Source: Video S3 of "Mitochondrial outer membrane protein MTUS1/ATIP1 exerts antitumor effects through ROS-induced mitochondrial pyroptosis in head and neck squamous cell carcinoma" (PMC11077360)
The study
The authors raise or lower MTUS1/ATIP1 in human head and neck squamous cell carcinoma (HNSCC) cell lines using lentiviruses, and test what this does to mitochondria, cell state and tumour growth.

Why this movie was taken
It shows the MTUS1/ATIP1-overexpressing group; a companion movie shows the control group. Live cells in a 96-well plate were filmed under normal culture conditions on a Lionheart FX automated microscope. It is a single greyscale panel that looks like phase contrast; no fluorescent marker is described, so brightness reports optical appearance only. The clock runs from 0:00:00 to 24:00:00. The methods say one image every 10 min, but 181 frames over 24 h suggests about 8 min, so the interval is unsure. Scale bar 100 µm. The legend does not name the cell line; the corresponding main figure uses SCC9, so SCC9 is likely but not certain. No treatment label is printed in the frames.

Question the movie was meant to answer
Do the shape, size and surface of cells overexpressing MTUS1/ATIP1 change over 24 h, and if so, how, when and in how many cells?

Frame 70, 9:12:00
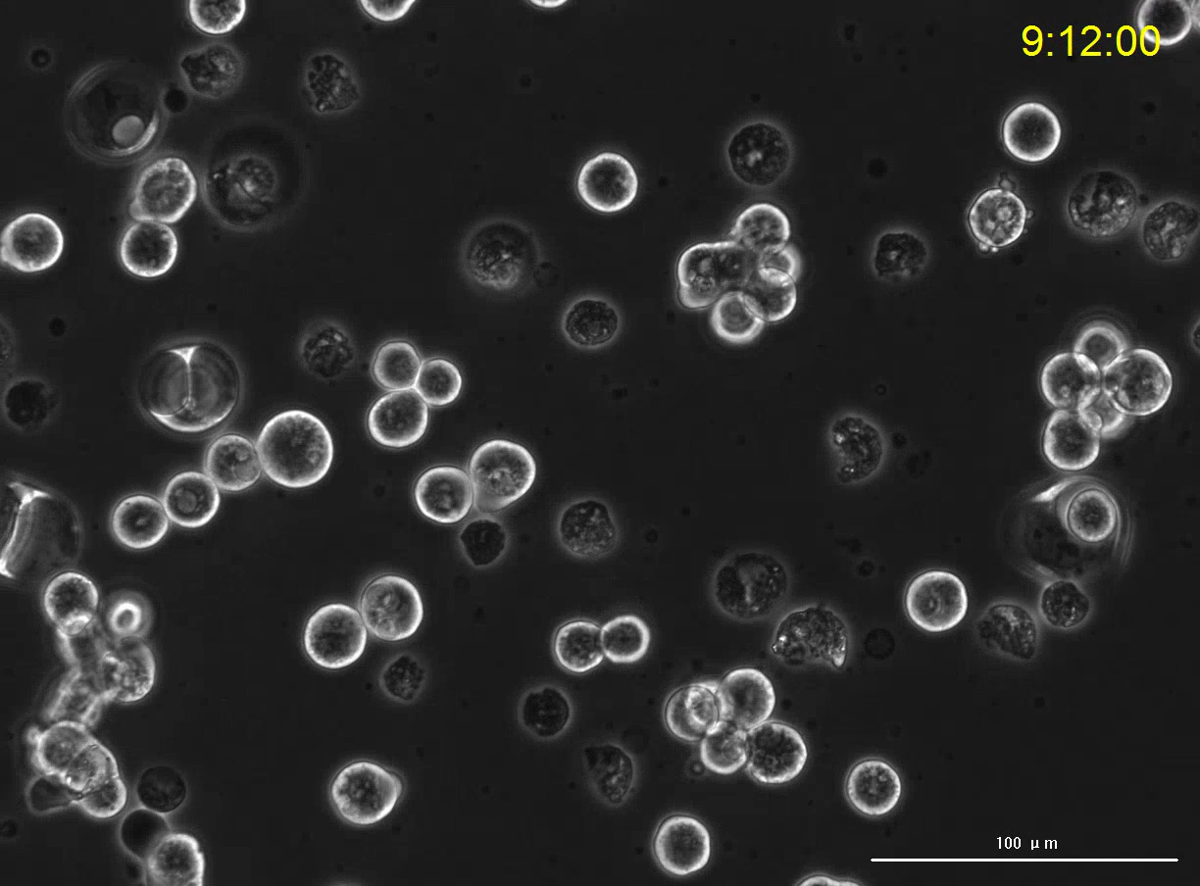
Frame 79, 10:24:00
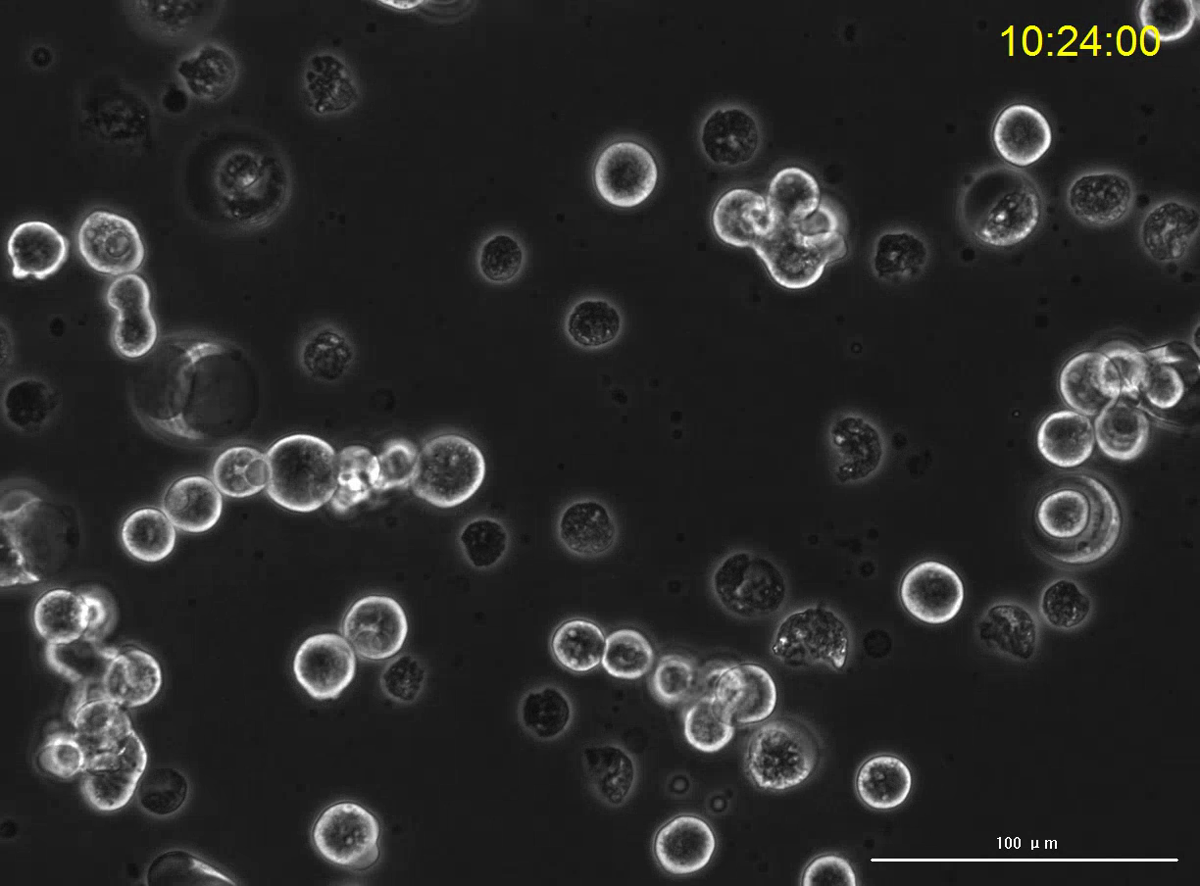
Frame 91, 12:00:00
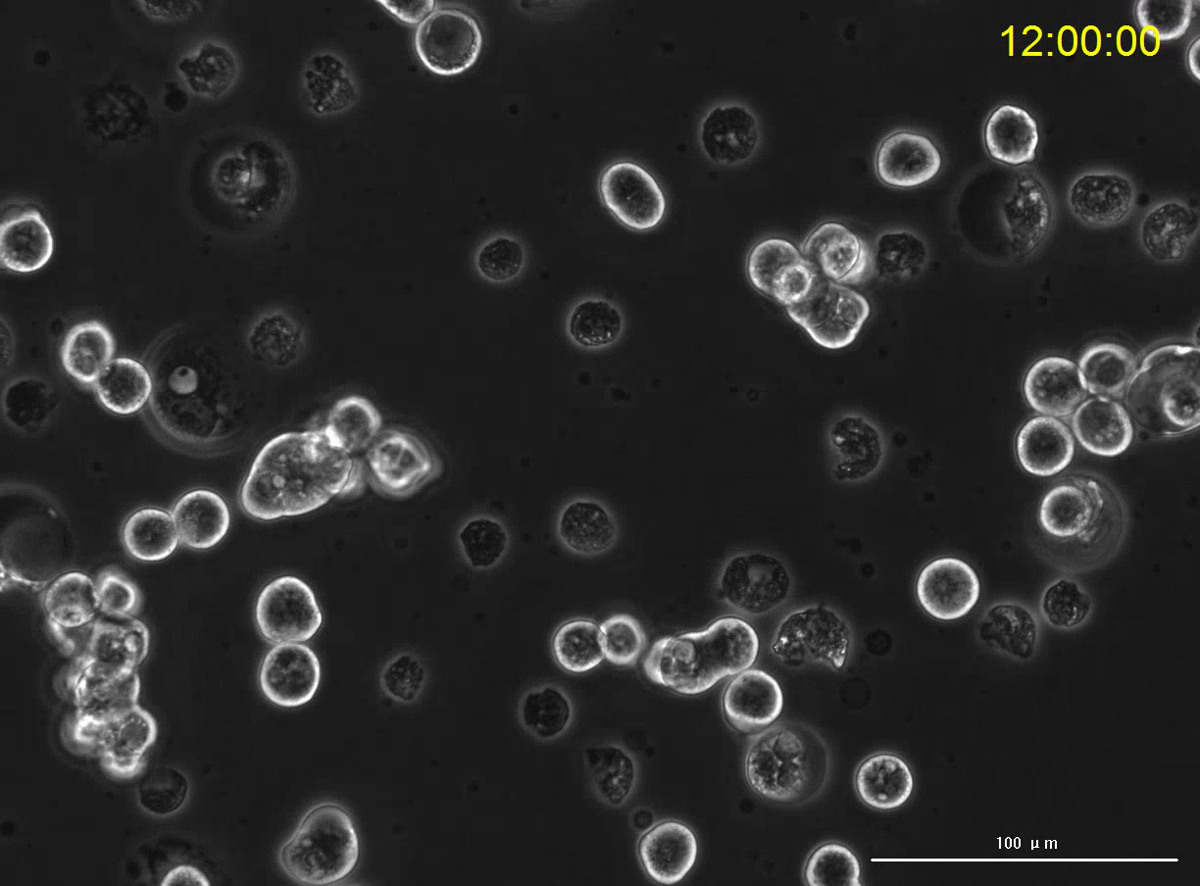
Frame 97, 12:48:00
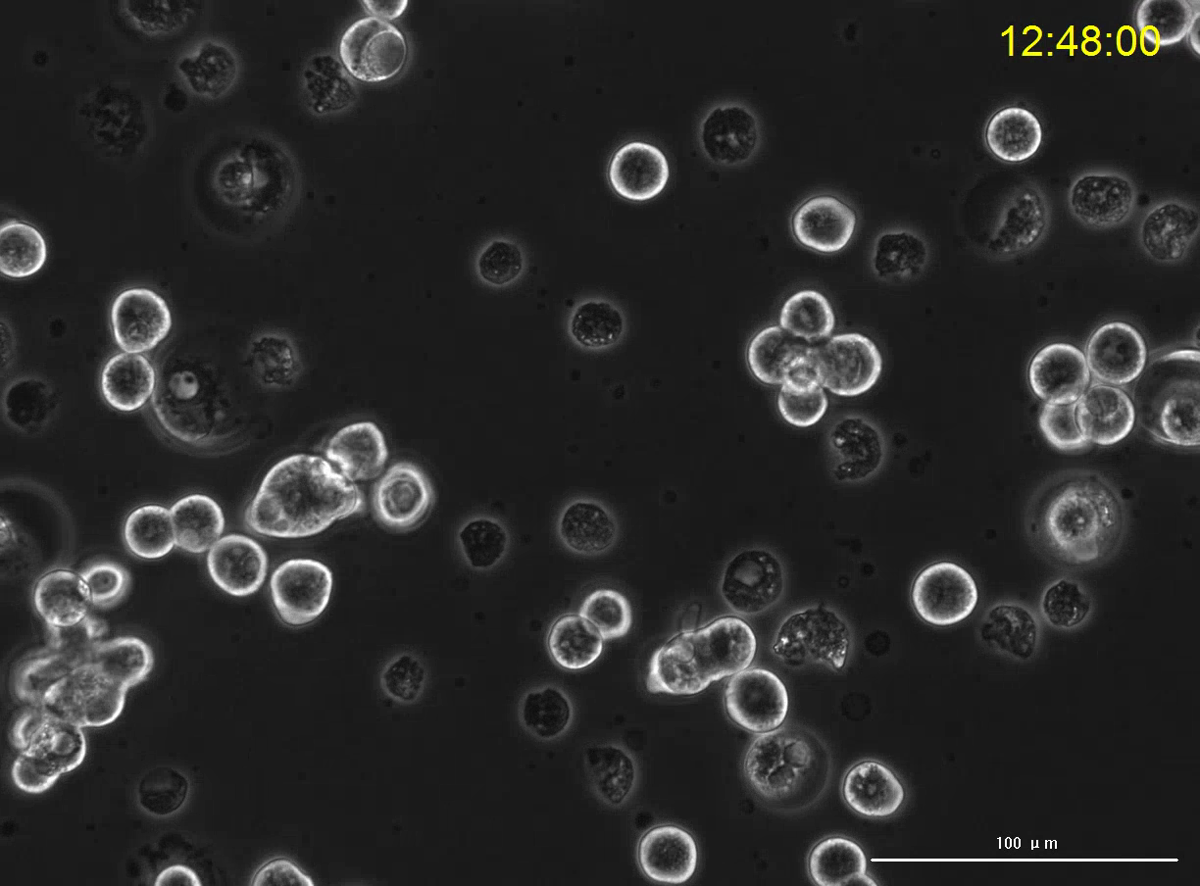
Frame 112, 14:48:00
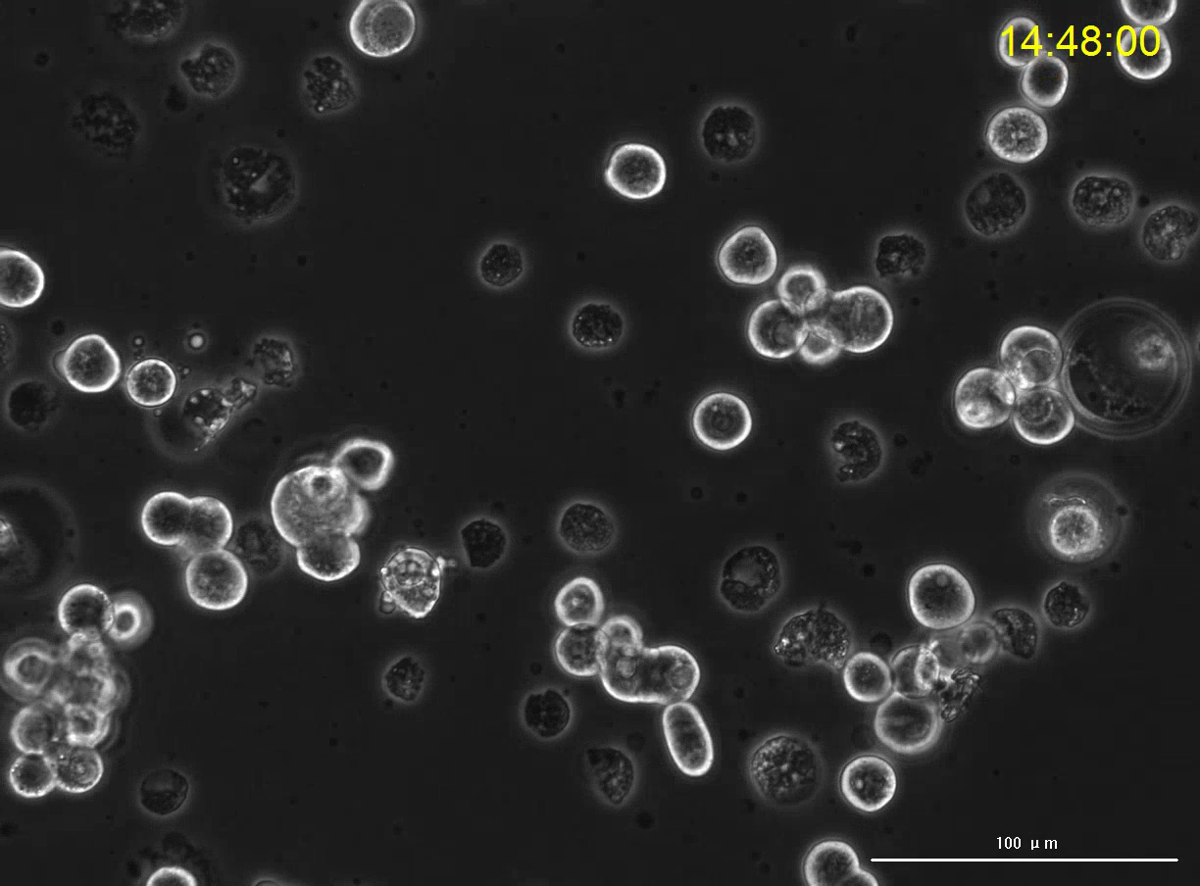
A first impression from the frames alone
An enclosed cell seems to outlive the rupture of its host by about 12 h. Seen: a round refractile body lies inside a crescent-shaped host through changes of orientation. The host loses contrast at about 11:28-11:44 and becomes a granular ghost, while the inner body keeps or regains a bright rim to 24:00. Known: in entosis the host usually kills the inner cell, though inner cells can escape. Inference: here the host dies first, so the inner cell's own membrane and death programme appear independent of the host's lysis, even when bathed in its contents. Temporary dulling at 12:16-12:48 and 15:04 leaves some doubt.

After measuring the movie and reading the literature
Swallowed cell outlasts its burst host
In one of two clear cell-inside-cell pairs, the inner cancer cell stayed bright and kept changing shape for the 12 hours left in the movie after its host burst; in the other pair the inner cell faded at about the time its host burst.

The decisive tests are missing: there is no z-stack, no membrane-integrity dye and no per-cell MTUS1 or gasdermin marker. The one repeat available went the other way. What follows is one event, 1 of 2 clear pairs.

That event is really in the movie. On the right a round cell about 17 µm wide lies in a clear vacuole inside a larger cell, whose cytoplasm is squeezed into a crescent. This is the classic look of a cell-in-cell pair. Its formation is hidden by overlap; engulfment and an aborted division are both possible.

The host collapses within an hour. Its crescent falls from 132 to 62 grey levels between 11:12 and 12:00, leaving a thin shell and a folded granular strip. The inner rim is still 158 at 11:44. It then dulls to about 116-133 for some four hours, with host debris against it and a brighter core, and recovers to about 143. My rim series has a threshold floor, so it cannot alone exclude death in that interval. The unthresholded value at 24:00 can be compared: inner cell 141, free cells 144-194, ghosts 55-60, and the dead inner body of the second pair 96. The inner cell also blebs and changes shape. Its aligned correlation is 0.81, against 0.88-0.91 for free cells and 0.92-0.99 for nine of ten ghost patches; the tenth gave 0.56, so this index is supporting evidence only. The cell thus looks intact and active for 12.3 clock hours after host lysis, when the movie ends.

In the second pair, at the right edge, an equally clear inner cell lost its rim as its host thinned and burst, and became a static granular body. A third candidate was already dull. The reader's wider inference, a guest death programme independent of host lysis, is therefore not established; the survivor may simply have been less affected, like the many free survivors. The control has too few cells to help.

The passages I read do not report this. Fig 3A uses this field, and a 12 h 'large bubble' arrowhead points at about this pair. The biology is known: inner cells survive outer cells killed by T cells (PMC9489212), inner fate varies regardless of host status (PMC6076230), and outer-only death is a listed outcome (PMC7563411). What remains new is the setting alone, and that from one unlabelled pair.

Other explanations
1. Overlap, one cell above another: about 0.05. Against: held in a fixed shell for 12 h while neighbours roamed; crescent wraps it. For: no z-data.
2. One cell, with the 'inner cell' being its contracted body in a giant bleb or detached membrane: about 0.1. For: vacuolated single cells occur in this field; entry hidden. Against: complete inner rim with clear vacuole, and outer cytoplasm with its own vesicles and granular remnant that fails separately.
3. Inner body dead, moved passively: about 0.05 as the reading of the late frames. For: dip, brighter core, imperfect metrics. Against: 24:00 ring 141 against 96 for the dead second body and 55-60 for ghosts; blebs.
4. Origin by aborted division (dumbbell at f34) or by engulfment: unresolved; this concerns formation, not order of death.

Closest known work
Nearest: PMC9489212 (opened by passages). In melanoma and breast tumour cells, T cells often kill the outer cell of a cell-in-cell structure while the inner cell stays intact, caspase-3/7 negative and alive. Same: outer cell dies, inner survives. Differs: external T-cell killing, many cells and markers; here one unlabelled HNSCC pair dying from within.
PMC6076230 (opened by passages): H1299 live imaging; inner cells survived about half of events regardless of host status; hosts could die. This matches a mixed outcome such as 1 of 2.
PMC7563411 (opened by passages): review listing death of inner, outer, both or neither.
PMC5682879 (search opening only): pyroptotic death and lysis separable.
Left as new: only the setting, one event in an MTUS1-overexpressing HNSCC culture reported to undergo GSDME pyroptosis. One search for that combination returned no match.

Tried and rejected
Dulling at 12:16-15:04 as death: judged unlikely from pictures and the later recovery, though the thresholded rim series alone cannot decide. Drift and duplicate frames: none that matter. Formation of the pair: hidden by overlap f36-43. Repeats: second pair came out against; upper-left body already dull; left giant cell is vacuolated, not a clear pair. Larger late diameter as swelling: rejected, debris is included. Raw frame difference as vitality: replaced by aligned correlation, which is itself imperfect (one ghost patch 0.557). General independence of inner death from host lysis: dropped, 1 of 2.

